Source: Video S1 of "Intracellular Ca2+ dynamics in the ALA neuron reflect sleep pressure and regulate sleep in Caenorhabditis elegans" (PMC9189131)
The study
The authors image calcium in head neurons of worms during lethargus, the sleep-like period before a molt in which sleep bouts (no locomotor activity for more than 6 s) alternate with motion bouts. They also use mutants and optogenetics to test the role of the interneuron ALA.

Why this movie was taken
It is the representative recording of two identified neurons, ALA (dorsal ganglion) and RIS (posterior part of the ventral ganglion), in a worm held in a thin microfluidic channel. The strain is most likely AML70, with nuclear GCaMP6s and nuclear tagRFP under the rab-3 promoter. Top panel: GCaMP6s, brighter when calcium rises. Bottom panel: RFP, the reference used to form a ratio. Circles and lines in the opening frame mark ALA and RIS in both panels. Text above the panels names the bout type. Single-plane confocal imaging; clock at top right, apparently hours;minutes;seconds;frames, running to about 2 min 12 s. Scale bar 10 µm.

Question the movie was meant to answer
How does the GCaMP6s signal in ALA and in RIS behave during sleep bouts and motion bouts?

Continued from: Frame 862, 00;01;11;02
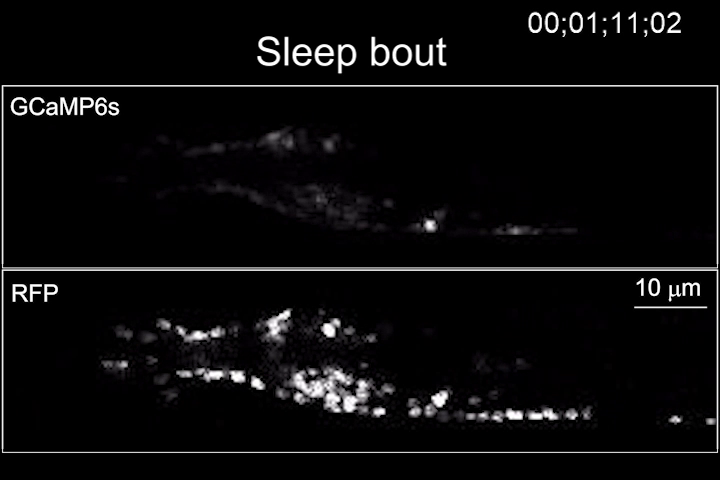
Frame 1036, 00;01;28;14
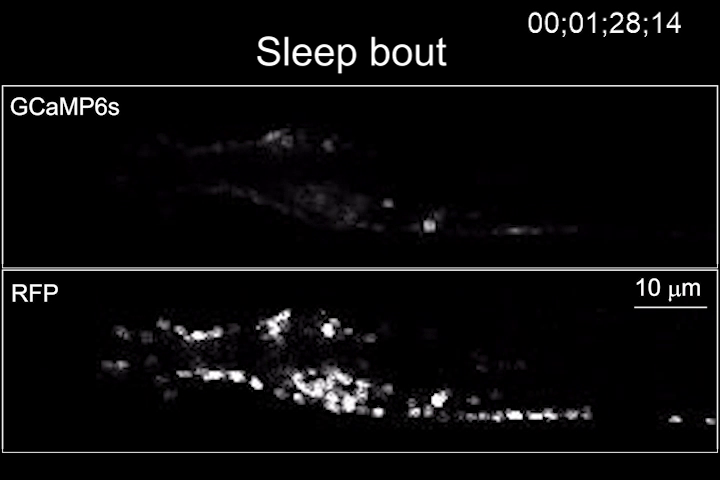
The worm remains asleep, and one more neuron becomes active while most of its head circuit stays quiet. The nucleus at the upper rear edge of the ventral ganglion, faint at 71 s, gains GCaMP6s steadily, stands out by 77 s and is still rising at 88 s. Its modest RFP holds its position without a matching rise, so its calcium has probably increased. Sleep therefore does not silence every neuron. By position this is the neuron that was bright in the first sleep bout, but it becomes active here more than 20 s after sleep began, so it does not mark sleep onset. It could be another sleep-active neuron or one that escapes RIS inhibition; the head does not move in response.

RIS remains the brightest GCaMP6s nucleus, some 40 s after its rise began, but it has started a slow decline and loses about a tenth of its signal over the interval. Its output probably continues to hold the rest of the ventral ganglion down, as those neurons stay dim or fade a little more.

ALA continues its slow descent without a transient, although its RFP stays strong. At 88 s it is still about twice as bright as in the first sleep bout, so it is relaxing from its motion-bout rise rather than resting at baseline.

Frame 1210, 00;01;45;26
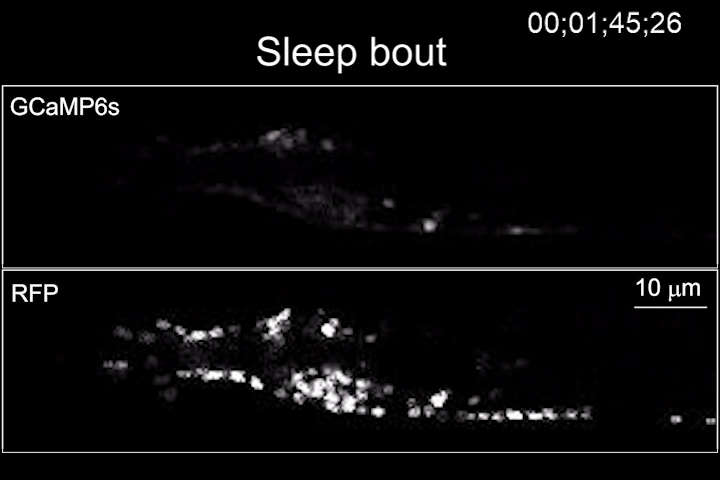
The worm remains asleep while RIS calcium keeps easing down from its plateau. RIS is still the brightest GCaMP6s nucleus nearly a minute after its rise began, yet it dims by about another tenth, continuing the slow decline already under way, while its RFP stays in place. This is probably waning RIS activity late in a bout, with some GCaMP6s bleaching possible. Before the earlier motion bout, RIS also fell, but faster, and ventral ganglion neurons brightened within a few seconds. Here they stay dim and the RFP nuclei hold position, so a partial, slow RIS decline does not promptly wake the circuit. RIS is in fact only back near its level in the first sleep bout, so enough inhibition probably remains, or waking also needs a separate arousal signal.

The neuron at the ganglion's upper rear edge peaks at about 96 s and then dims by roughly a quarter, so its activity is sustained, slowly varying and compatible with sleep.

ALA shows no transient and its decline nearly levels off, still clearly above its level in the first sleep bout. Other dorsal ganglion neurons hold or rise slightly, which argues against strong bleaching as the main reason RIS dims.

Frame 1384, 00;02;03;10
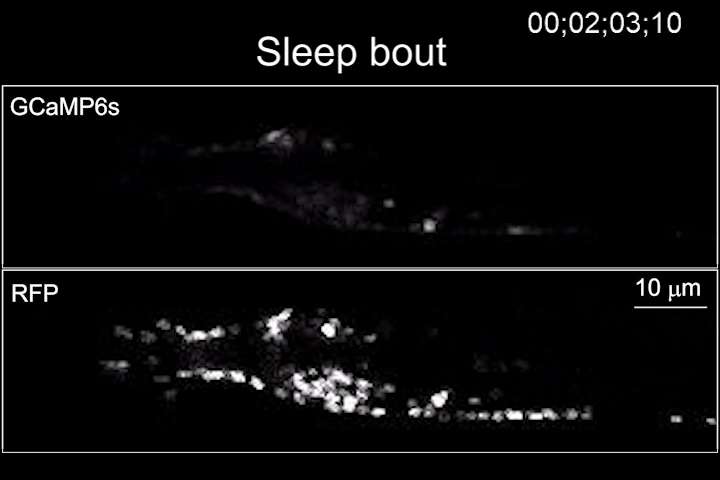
The worm stays asleep for another 17 seconds with no visible change of state. The RFP nuclei hold their positions, so the quiescence has now lasted more than a minute. RIS is still the brightest GCaMP6s nucleus about 75 s after its rise began, with at most a slight further softening. Its easing has therefore not become the steeper fall that came before the motion bout. RIS has probably settled at a lower but still raised level of activity, close to that of the first sleep bout, and this seems to be enough to accompany continued sleep, although some GCaMP6s bleaching could add to the softening.

Most ventral ganglion neurons remain dim, with no group brightening as it did before waking. The neuron at the ganglion's upper rear edge remains clearly visible with modest fluctuations, so its activity continues without disturbing quiescence.

ALA drifts slightly lower and shows no transient. It is now far below its motion-bout level but still above its level in the first sleep bout. Prolonged sleep therefore continues while ALA calcium slowly runs down, with no new rise throughout this bout.

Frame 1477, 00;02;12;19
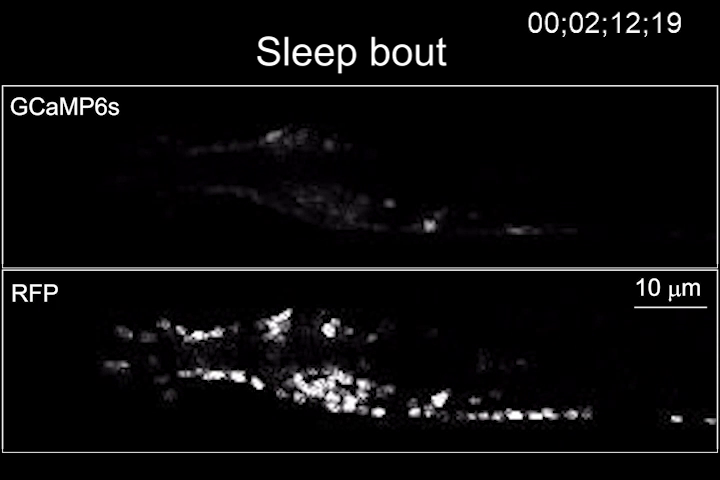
The worm is still asleep when the recording ends, with no visible change of state over these last 9 seconds. RIS remains the brightest GCaMP6s nucleus in the head about 84 s after its rise began, with at most a slight further softening while the RFP nuclei hold position. Most ventral ganglion neurons stay dim, with none of the group brightening that came before the motion bout, and the upper rear-edge neuron persists. RIS has therefore eased without the circuit waking, so its remaining output is probably enough to support quiescence.

ALA is at the lowest level of this sleep bout, without a transient. Across the recording, RIS calcium was high in both sleep bouts and less than half as high in the motion bout, and it changed within seconds of the state changes. ALA did the opposite but slowly: low in the first sleep bout, rising almost threefold during motion, and falling over more than a minute of sleep to a level still above where it started. The sign of the ALA change is clear, but this movie holds just one motion bout, and GCaMP6s bleaching could add to the late fall. Nor does lower ALA calcium in sleep rule out a role for ALA in promoting sleep.

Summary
The worm in lethargus alternates between two neuronal states. In sleep RIS holds high calcium and most ventral ganglion neurons are quiet; in motion this reverses, and ALA calcium rises. From other work, RIS promotes quiescence mainly through FLP-11 peptides [PMC4805538], so its output probably restrains these circuits.

The worm slept until about 24.5 s. RIS dimmed from about 19 s and upper ventral neurons brightened from 20 to 21 s, before the motion label and well before the head first moved at about 27 s. The head then retracted three times (about 27, 35.4 and 43.5 s), each followed by a hold and a re-extension (about 30.2 to 31, 39.6 and 45.5 to 47.9 s). Head muscles probably contracted against a nearly fixed body, which nevertheless slipped back by about 1.4 µm in all.

RIS rose from about 48 s, and sleep was scored again at about 49 s. RIS peaked at about 62 to 66 s, eased slowly from about 72 s and stayed the brightest nucleus in the head to the end, while most ventral neurons faded. ALA stayed high into sleep and ran down over more than a minute.

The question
RIS GCaMP6s is high in sleep and less than half as high in motion. It is steady in the first sleep bout (0 to 18 s), low from 28 to 47 s, back up by 53.6 s, above its first level at 62 s and close to it at 132 s, with little RFP change. Its changes bracket the state changes within seconds.

ALA goes the other way, slowly. Its GCaMP6s is low in the first sleep bout, starts to rise at about 28 s just after movement begins, reaches almost three times its sleep level by the end of the motion bout, and does not drop at sleep onset. It is still more than twice its first level at 71 s and about one and a half times at 132 s. It has no sharp transient at single retractions. A neighbouring nucleus rises too, but fades much faster in sleep and leaves ALA visible alone, so the ALA signal is its own. The strong RFP of ALA is nearly saturated here and cannot show small focus changes, and there is only one motion bout, so the GCaMP6s/RFP ratio over many bouts is needed.

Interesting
1. ALA rises after movement starts and outlasts it. It could report waking, or sense the strain of the retractions, since ALA responds to strong touch with prolonged calcium rises [PMC3878553]; its lingering activity could also help build the next sleep bout. Confidence is good for the timing, low for cause. Paralyse muscle and ask whether ALA still rises at waking, and silence ALA during motion bouts and measure the next sleep bout.

2. Head retractions begin 8 to 8.5 s apart. Upper ventral neurons brighten for 3 s or more before all three, and a front-edge neuron starts about 1 s after each and peaks near release. That lag is steadier than its lead before release (about 2, 3.5 and under 1 s), so it more likely follows contraction than triggers extension. Confidence is good for the sequence, low for cause. Identify and drive each group while imaging muscle calcium.

3. A neuron at the upper rear edge of the ventral ganglion is bright in the first sleep bout and faint in motion, but returns only from about 68 s, roughly 20 s after sleep began. It tracks established sleep rather than onset. The nucleus beside RIS, probably AVK, does the reverse, more than doubling in motion. Confidence is moderate. Identify both with NeuroPAL, then silence them.

4. RIS eases by about a quarter from about 72 s without waking, whereas its faster fall at 19 s came with ventral brightening. Waking may need a deeper or quicker fall, or a separate arousal signal. Confidence is low. Inhibit RIS by graded amounts during sleep and record ventral activity.

